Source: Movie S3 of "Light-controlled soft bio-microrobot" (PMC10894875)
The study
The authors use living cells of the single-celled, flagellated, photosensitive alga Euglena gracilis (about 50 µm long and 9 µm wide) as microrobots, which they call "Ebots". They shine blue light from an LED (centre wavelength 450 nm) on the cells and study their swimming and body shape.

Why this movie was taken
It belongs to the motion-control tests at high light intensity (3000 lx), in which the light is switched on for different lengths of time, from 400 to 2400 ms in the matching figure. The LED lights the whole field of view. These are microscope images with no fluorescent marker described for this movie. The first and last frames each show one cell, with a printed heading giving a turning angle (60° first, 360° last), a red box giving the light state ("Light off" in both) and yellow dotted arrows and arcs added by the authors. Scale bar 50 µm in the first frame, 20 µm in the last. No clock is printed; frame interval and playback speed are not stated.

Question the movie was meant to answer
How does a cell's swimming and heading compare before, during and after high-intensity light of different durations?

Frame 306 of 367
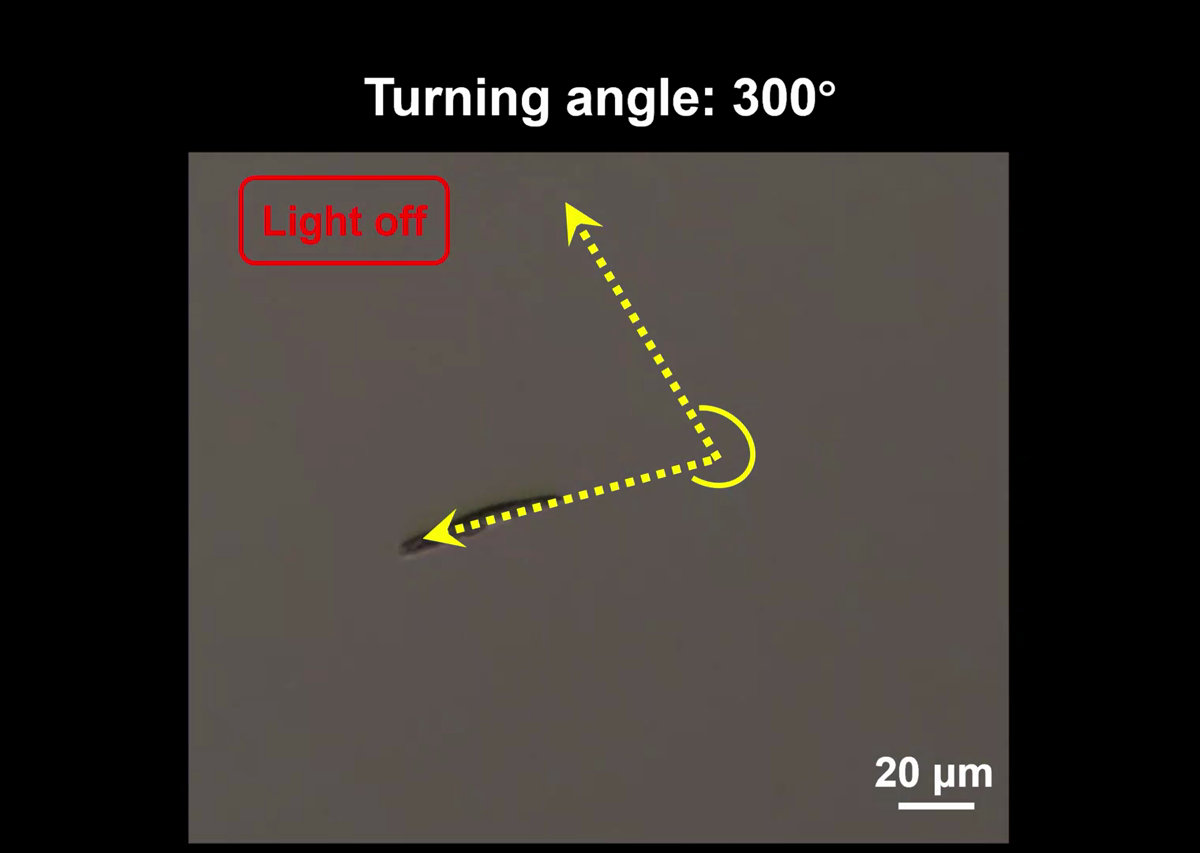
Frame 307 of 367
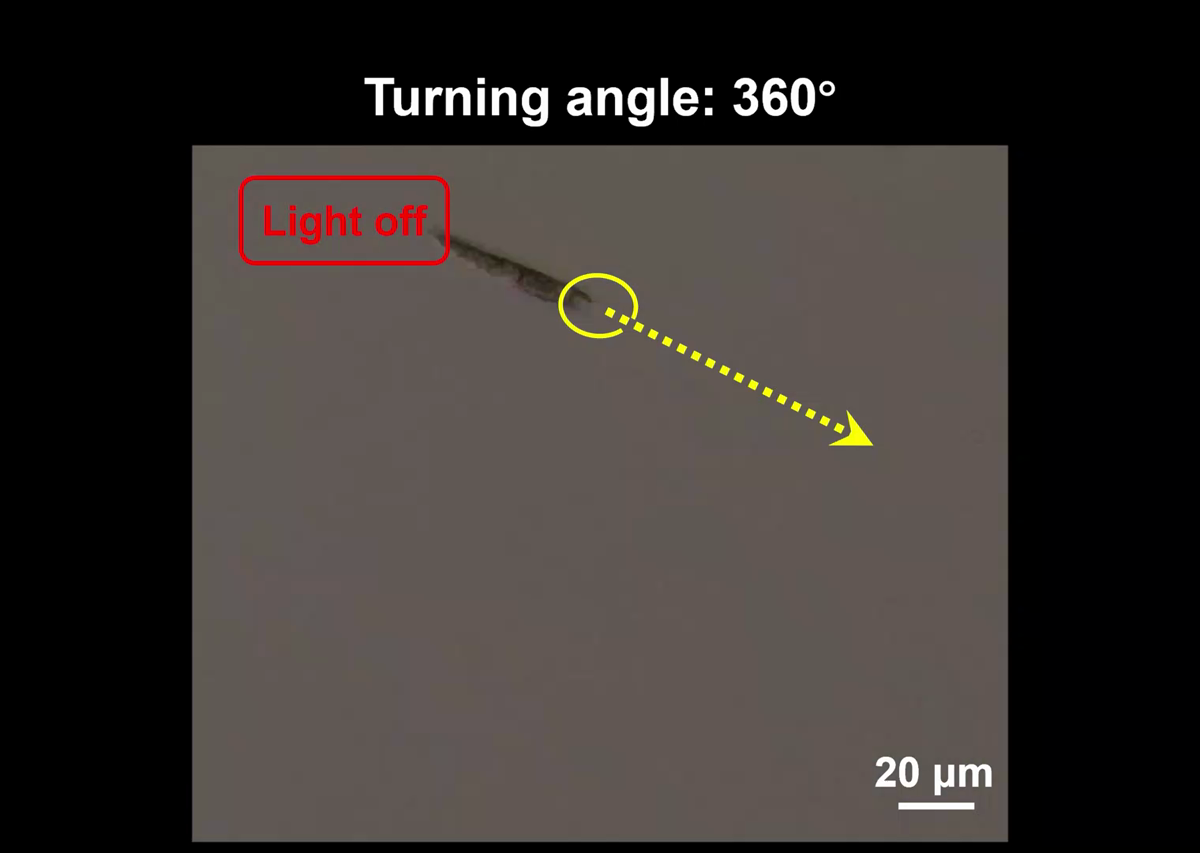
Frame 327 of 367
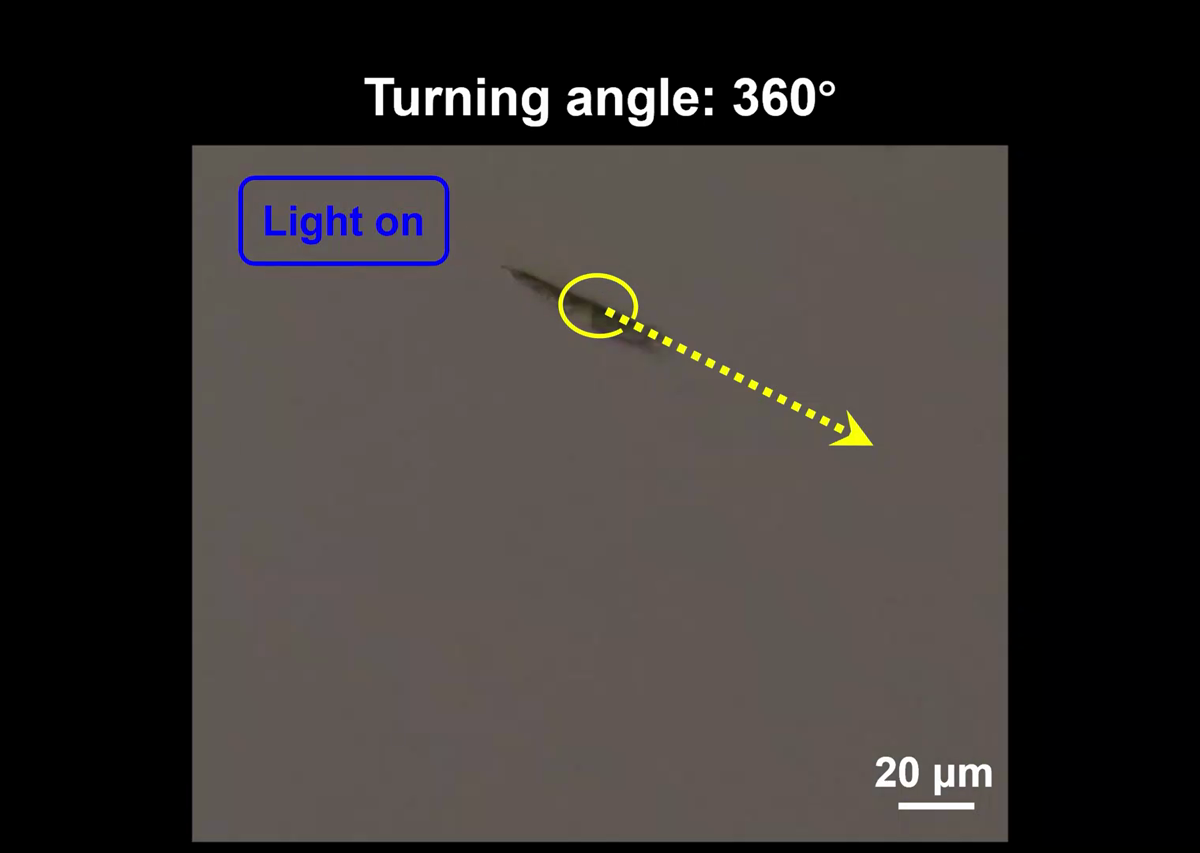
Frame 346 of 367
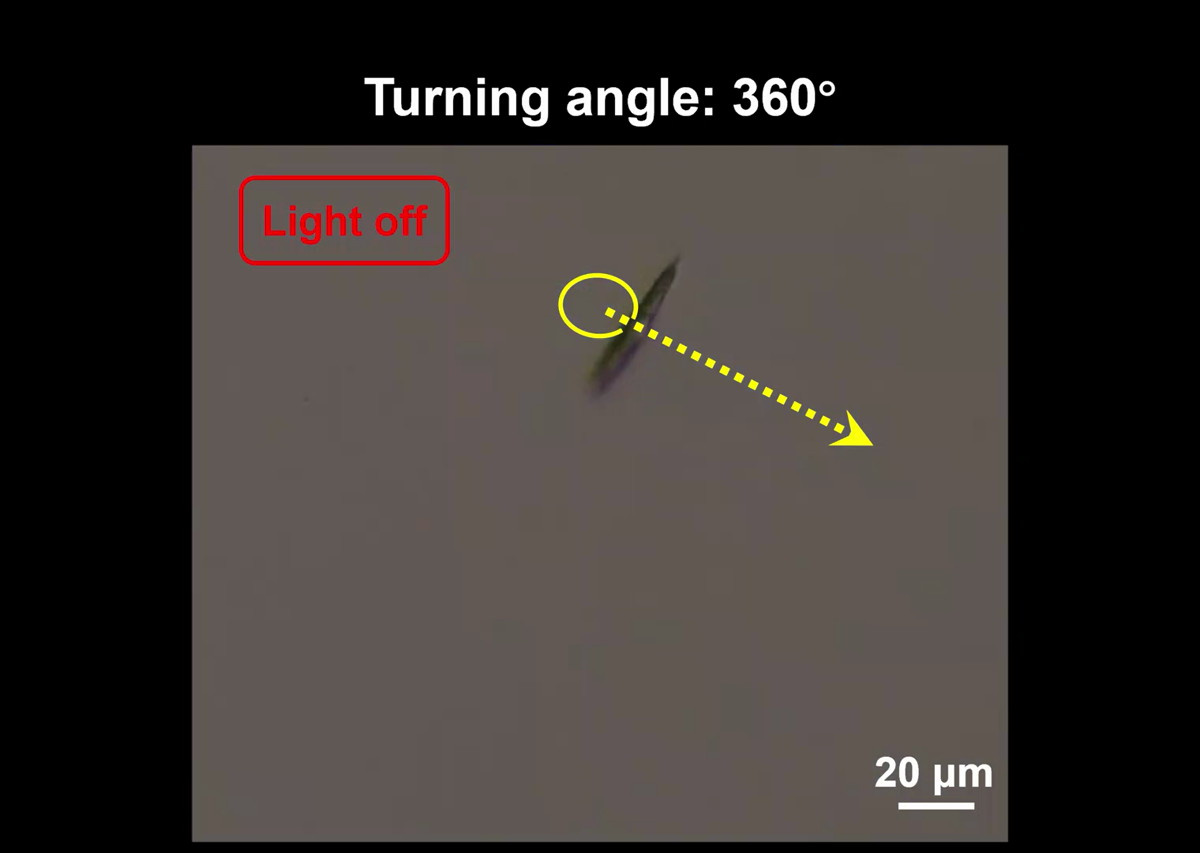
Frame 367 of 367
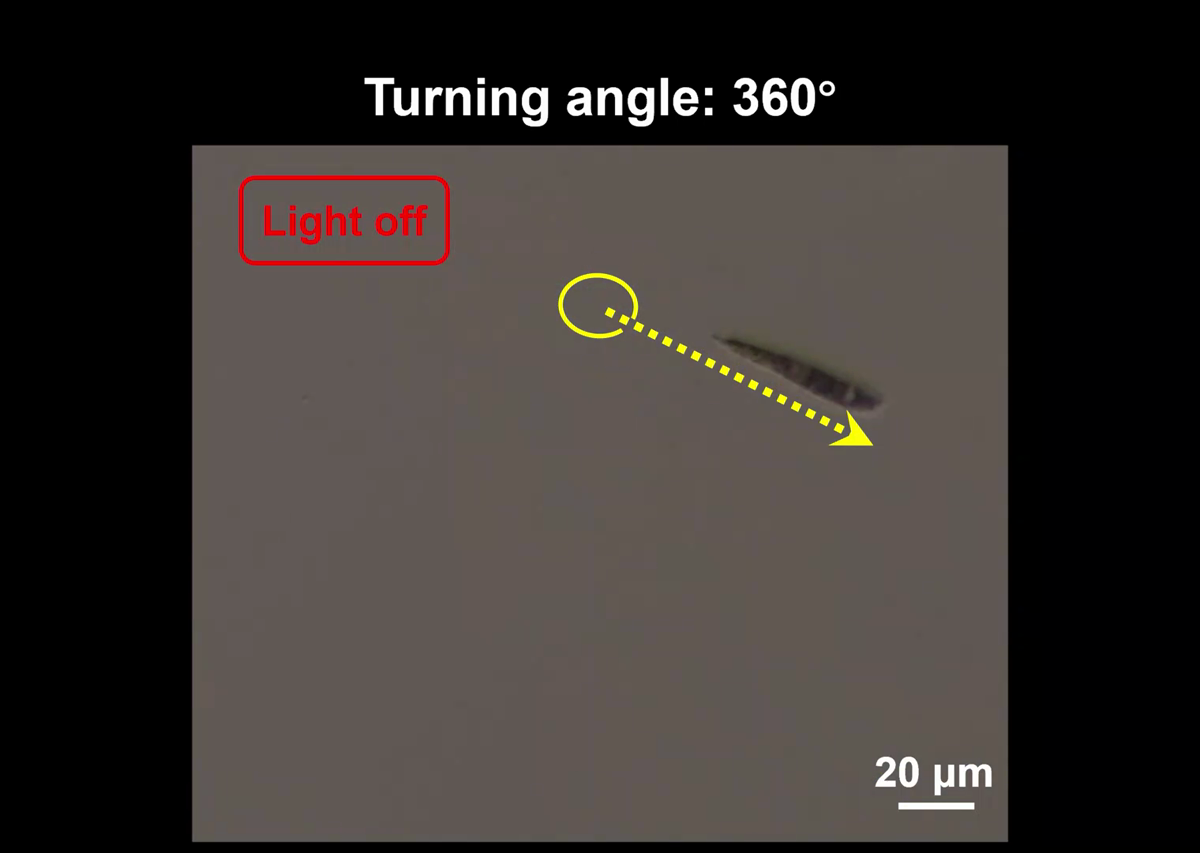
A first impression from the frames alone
The pivot continues through about a quarter turn in darkness, then stops within a few degrees of the original heading. Frames: at frame 346 the field is dark with about 95° still to go. The cell keeps turning the same way for about seven frames, slowing from about 18° to 10° per frame, then swims straight. The 180° cell turns about 35° more after its first dark view. Inference: the turning beat has a memory beyond the light. If the 360° clip used the longest listed pulse (2400 ms, an assumption) over its 18 lit frames, one frame is about 0.13 s and the persistence is near 0.9 s. That exceeds the roughly 200 ms cAMP decay cited in the notes and would point to a slower step, such as downstream phosphorylation, calcium or flagellar mode switching. Total angle would then be a lit part plus a dark tail.

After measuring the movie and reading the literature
Euglena keeps turning briefly after light goes off
In one clip a spinning Euglena turned about a quarter circle more after the blue light went off, but turns also started late and other cells turned less or swung back, so an ordinary response delay is the likeliest reading and a slow memory is not shown.

What could not be tested comes first: the movie has no clock, no visible flagellum and no measured roll phase, so the cause of any turn in darkness stays inferred.

When strong blue light hits Euglena, its flagellum changes beat and the cell pivots on the spot. The first reader noticed that in the 360° trial the pivot goes on after the light ends. That is true. The field is dark from frame 346, with no blue left, and the long axis moves from 417° to about 512° by frame 353, another 94°, before the cell swims off along nearly its original line. Dark steps fall from 17-19° to 6-13° per frame. The match to the starting line is how the authors labelled this '360°' clip, so it is not itself a finding.

A quarter turn in darkness occurs in 1 of 6 trials. The 60°, 120° and 180° cells turn a further 28°, 24° and 39°; the 300° cell only 4-8°; the 240° cell nearly stops while lit and then swings back by about 30°. Movie S1 adds one cell with roughly 90-110°. Movie S4 cannot be read.

The missing half is the start: in 6 of 6 trials the turn begins 2.5-6.25 frames after light-on, and in 5 of 6 it ends after light-off. In 3 of 6 (120°, 180°, 360°) the turn lasts 11.2, 13.5 and 20.2 frames for 12, 14 and 18 lit frames, like the light pulse shifted in time. The authors' line of angle against pulse length passes through about zero, as that would predict. Against it, the 60°, 240° and 300° turns are shorter than the light, and the 360° and Movie S1 tails look longer than their start delays. Latency is thus the likeliest reading (about 60%), not a proven one.

The proposed slow chemical step is not supported. Lit frames (5, 12, 14, 22, 20, 18) do not follow the listed pulses, so 2400 ms over 18 frames is not a safe ruler; the paper's average speed would give about 0.45-0.5 s for the tail, also a weak clock. Nor is cAMP clearly gone by 200 ms: one study finds an early dip, values near control at 200-500 ms and dark levels only beyond 1 s. The nearest paper gives 0.23 s for switching on the turning beat and describes switching back on stimulus reversal; slow recovery at light-off was noted earlier.

In the text, captions and Fig. 2 that I read, the source paper reports total angle only; the pictures of Figs. 1c and S5 were not opened. I judge this a small, real example of a known kind of delay.

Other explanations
1. Discrete beat or body-roll completion, or adaptation in the light: the cell leaves the turn at a suitable phase (about 20%; may add to latency). For: tails from 4° to 94° and one reversal; turning ended early in the 240° trial. Against: nothing measured; roll phase was not tested.
2. A slow biochemical step beyond cAMP decay (about 12%). For: the 360° tail and the Movie S1 tail are both longer than their start delays (2 cells). Against: no clock; 5 of 6 trials in the main movie do not show an excess over the lit window; and the cAMP premise is not firm: PMC13024336 reports a fall at 50-150 ms, values at 200 and 500 ms not significantly different from the control, and dark-level cAMP only after more than 1 s. Even 0.9 s does not exceed that.
3. Artefact: LED afterglow, lost frames, out-of-plane motion (about 8%). Afterglow visible to the camera is excluded. One lost frame at the switch is possible (33° step) but would lengthen, not create, the tail. Foreshortening affects the 240°, 300° and Movie S1 clips, not the dark part of the 360° clip (axis length 154-176 px).
4. Passive inertia: excluded on established grounds (low Reynolds number).

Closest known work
Nearest: PMC11588070 (opened in parts): pipette-held E. gracilis switch to the turning beat on a step-up (actuation 0.23 +/- 0.06 s) and back when the stimulus is reversed; the authors hypothesise that back-switching is not directly actuated and likely slower and passive, perhaps sped up by restoring the light. Same: two-state beat, switching back at light-off. Differs: the passages read give no off-latency or free-cell dark turn angle. What is left as new is only the per-cell dark turn angle in free cells.
PMC5325543 (opened in parts): blue-light on-site rotation ending with the light, with 'slow recovery of on-site rotating cells' and transient freezing at light-off. Same: delayed recovery. Differs: population trace signal, no per-cell angle.
PMC13024336 (opened in parts): cAMP falls at 50-150 ms, is near control at 200-500 ms, at dark levels after more than 1 s. Differs: chemistry, no turning after light-off in the passages read.
PMC10894875: the source paper.

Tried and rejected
A first segmentation gave no output and a second locked on the frame border and label; both discarded. The 60° and 240° clips were retracked with a smaller window after a check caught the label or the arrow; the 300° axis is unreliable near frames 279-281 (foreshortened). A check's 60° post-light speed (0.01) comes from a failed track. Its pre-light speeds vary from 2.28 to 9.34 um/frame between clips, so swimming speed is a weak clock; only the 360° value is quoted. A first S1 track failed; a check's rerun is poor while lit and is backed by the frames in a check. LED afterglow was tested and rejected. 2400 ms / 18 frames as a clock was rejected as unverified. An equal on/off delay in every cell was considered and rejected: it fails in 3 of 6 trials and in Movie S1.

